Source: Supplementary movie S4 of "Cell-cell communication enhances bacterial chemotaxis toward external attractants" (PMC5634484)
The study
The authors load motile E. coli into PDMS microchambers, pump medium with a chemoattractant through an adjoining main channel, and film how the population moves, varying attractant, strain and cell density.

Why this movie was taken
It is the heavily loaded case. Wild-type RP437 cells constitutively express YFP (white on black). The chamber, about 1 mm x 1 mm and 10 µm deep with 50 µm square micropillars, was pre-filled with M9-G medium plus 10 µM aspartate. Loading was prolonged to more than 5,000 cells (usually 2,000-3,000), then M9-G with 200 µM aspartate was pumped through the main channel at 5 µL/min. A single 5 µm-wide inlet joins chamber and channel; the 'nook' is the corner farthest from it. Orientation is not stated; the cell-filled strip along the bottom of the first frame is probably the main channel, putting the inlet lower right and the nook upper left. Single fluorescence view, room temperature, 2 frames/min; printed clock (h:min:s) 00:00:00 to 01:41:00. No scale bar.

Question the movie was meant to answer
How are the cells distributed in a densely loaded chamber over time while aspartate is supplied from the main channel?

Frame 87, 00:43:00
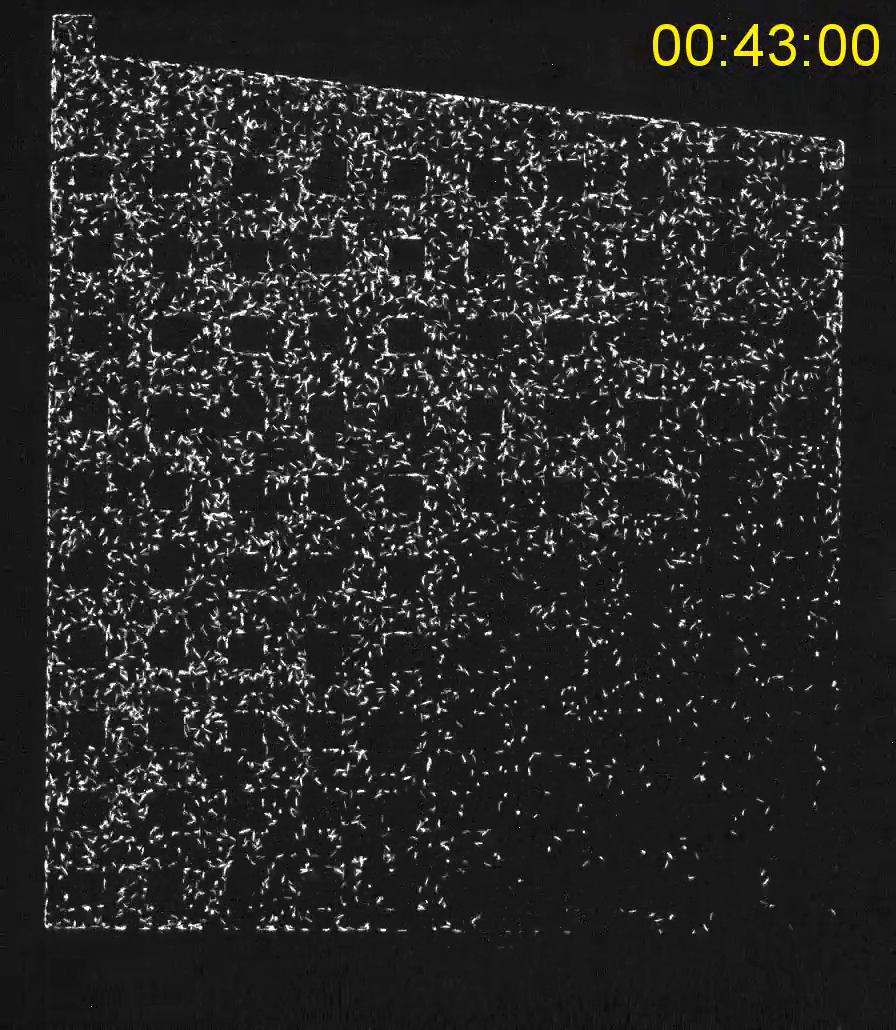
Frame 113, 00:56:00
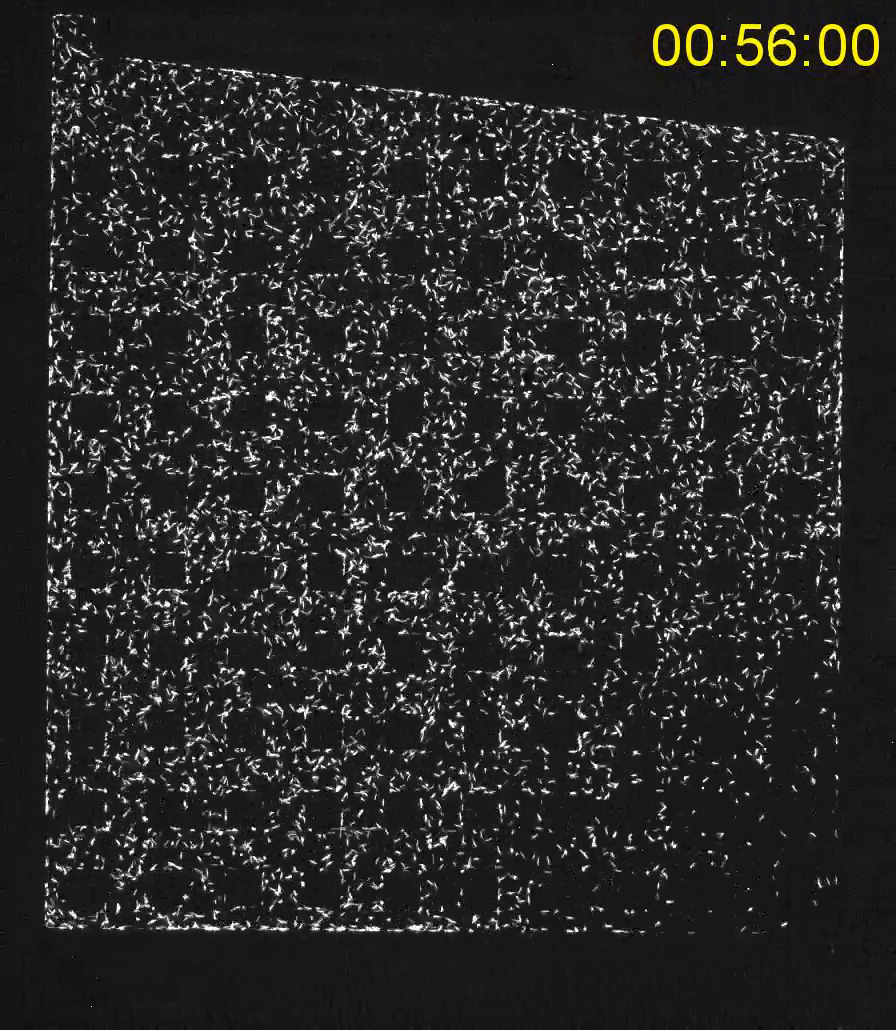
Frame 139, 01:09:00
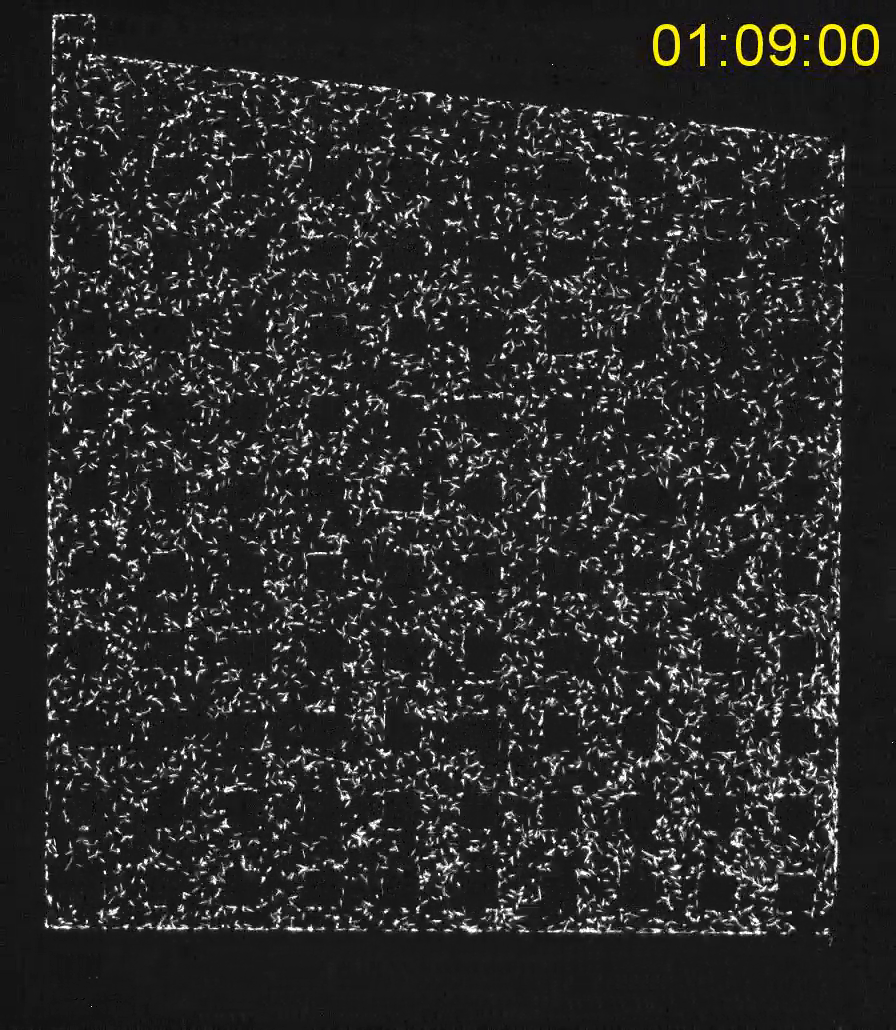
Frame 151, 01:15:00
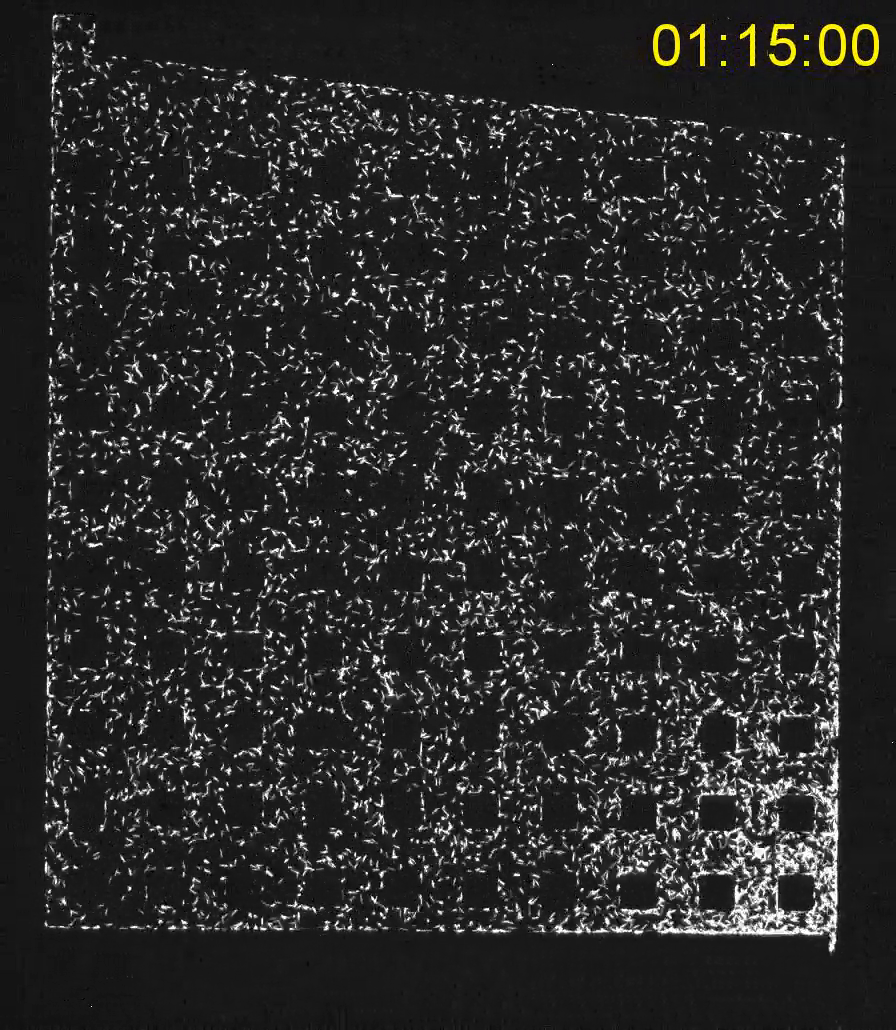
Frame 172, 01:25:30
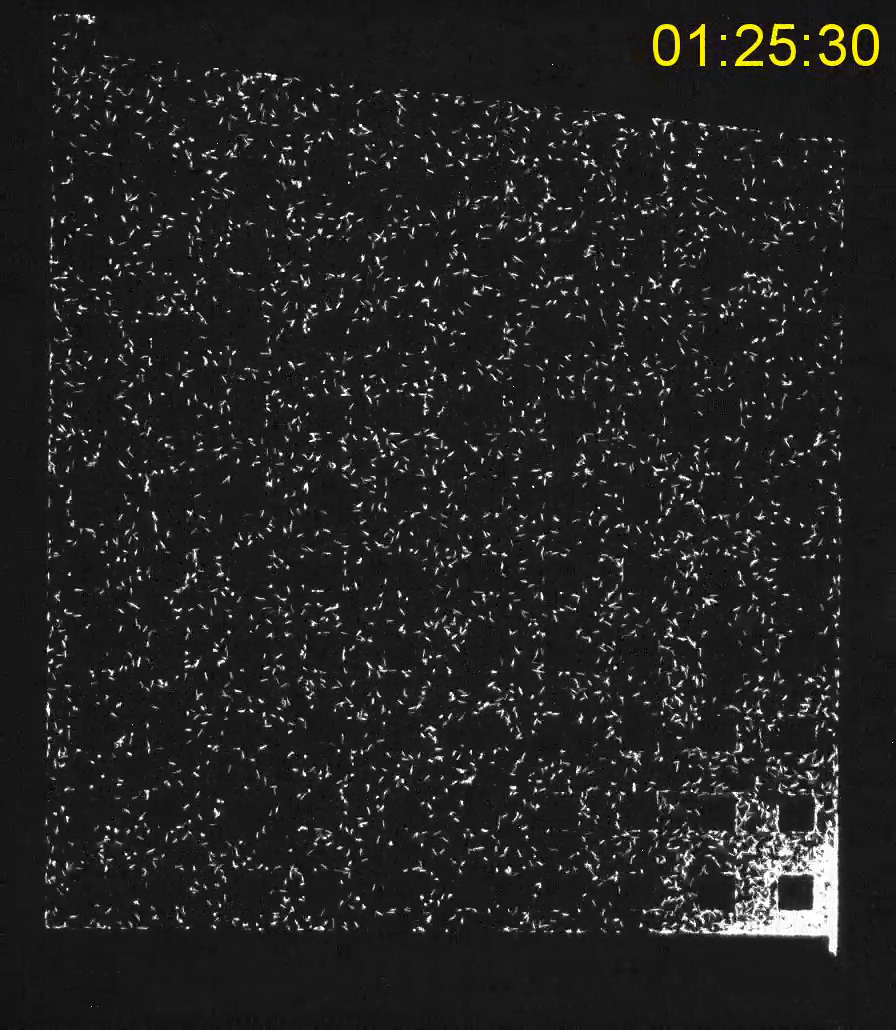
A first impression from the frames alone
Attraction to the inlet starts twice: a broad excess that relaxes, then a lasting crowd. Seen, with the notes' measurements: the sparse zone closes quickly at 56-60 min, a broad excess stands off the inlet at 61-62.5 min, density is nearly even by about 64-66 min, and a tighter crowd then forms at the inlet from about 69 min. Passive spreading cannot overshoot. Inference: the first excess could be a travelling band of cells consuming a residual attractant, or a balance point between an inward cue and aspartate. The second would be recruitment to aspartate at its entry. Two successive substrates or cues, or a damped oscillation between cell position and consumption, would both fit. The notes describe the overshoot but do not explain its loss and return.

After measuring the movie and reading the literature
Crowd nears the entrance, evens out, then returns
In the one densely loaded chamber filmed, swimming bacteria leaving the far corner moved as a broad band towards the attractant entrance, stopped short of it, evened out within about three minutes, and only then gathered at the entrance and began to leave.

Limits first: this is one chamber, no attractant was imaged, and there is no second dense movie. The cause is untested.

The chamber begins with cells crowded in the corner farthest from the aspartate inlet. The question was whether, on leaving, they are drawn towards the inlet once or twice. In this 1 of 1 dense movie there are two events.

Mean cell distance from the inlet passes the even-spread value at about 59 min, overshoots by 45 µm at 62 min, returns to even at 65 min, and then falls as the lasting crowd forms. The excursion survives four thresholds, exclusion of wall cells and splitting the chamber lengthwise. Peak counts show the same turn at about half the size. Walls do not move.

The space-time analysis that the reader asked for shows that the first excess is one crest. It travels from the nook side, speeds up after about 56 min to roughly 1.3 µm/s, stalls 360-440 µm from the inlet and fades, while the inlet itself stays sparse. The later crowd grows from the corner and adjoining wall from 66-68 min. Net cell loss starts only with it: +1 ±3 cells per minute at 62-66 min, -32 ±3 from 69. So 'attraction to the inlet starts twice' needs correction: the first event moves towards the inlet half without arriving.

How does the crest vanish? Pixel maps relax faster than diffusion would allow. Counts do not: diffusion would leave -2 to -8 µm and +6 ±5.5 is observed. The apparent thinning at the inlet rests on about 40 cells and is not significant. I therefore do not claim that cells swam back; loss of bias and mixing suffice. A flow pulse is unlikely because the nook rose relative to mid-chamber, but immobile objects were too few to test it directly.

Two successive cues is the best reading. One damped oscillation, or a balance point, remains possible.

Normally loaded wild type goes in one sweep; Δtsr and the simulations show no relapse. These are contrasts, not replicates.

The paper reports dispersal and later exit and plots only total counts, which are blind to the excursion; its tracer profiles stop at 40 min. Waves that reverse, disintegrate or follow one another are known in E. coli. What remains is an unreported intermediate step of a known kind. The next test is the same profile in the two sister chambers of Fig. 5a.

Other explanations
1. One damped oscillation between cell position and consumption/secretion (about 20%). For: mean distance swings below even, back, below again. Against: no significant positive rebound (+7 ±6 counts, 0 to +2 pixels), and the second excess differs in place and shape. One cycle cannot decide.
2. Balance between an inward cue and insensitivity to or avoidance of high aspartate near the inlet (about 15%). For: sparse inlet patch. Against: normally loaded cells go straight to the corner at the same 200 µM (S2).
3. Flow pulse or PDMS deformation (about 5%). For: apparent inlet thinning at 63-64 min (pixels only). Against: cell-free inflow through the one opening should not raise the nook relative to the middle, yet the count ratio nook/650-850 µm goes 0.88 to 0.95 to 1.07, each ±0.035 relative; walls fixed. Direct test failed: 0 to 3 immobile objects per window, too few.
4. Noise, or passive spreading for the whole sequence: rejected for the overshoot. Passive mixing for the fading alone is not rejected.
Other: about 5%.

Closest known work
PMC5634484 (opened, source): same movie; reports start and end, not the intermediate approach and evening-out. 
PMC4032360 (opened, passages), the nearest independent paper: E. coli waves in linked microchambers collide, then reverse within about 10 min, disintegrate or continue; it cites Adler for successive waves using different nutrients. Same: waves that fade or reverse, and successive waves. Differs: collisions over hours and no imposed aspartate source. 
PMC3789734 (opened, passages): simulated swimmers sensing ambient and secreted attractant gather in narrow boxes. PMC2924242 (opened, passages): travelling pulses from secreted attractant plus nutrient. Neither describes a stall and restart in the passages read. PMC5056481 and PMC8536744: search abstracts only. 
Left as new: a band that stalls short of an external source before a second recruitment there, in one chamber.

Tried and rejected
Rejected: sampling fluctuation, threshold choice, wall-hugging cells, one-sided effect, stage drift (15). My own first claim that cells swam back faster than diffusion: supported by pixels, not required by counts, so withdrawn (35). Inlet thinning at 63-64 min: not significant by counts (35). Immobile-object flow test: uninformative (34). Searches for a published overshoot and relaxation in this setting found none (18, 19, 23-26, 30, 31). Cannot be run here: replicates, α-methylaspartate, mutants at the same density.

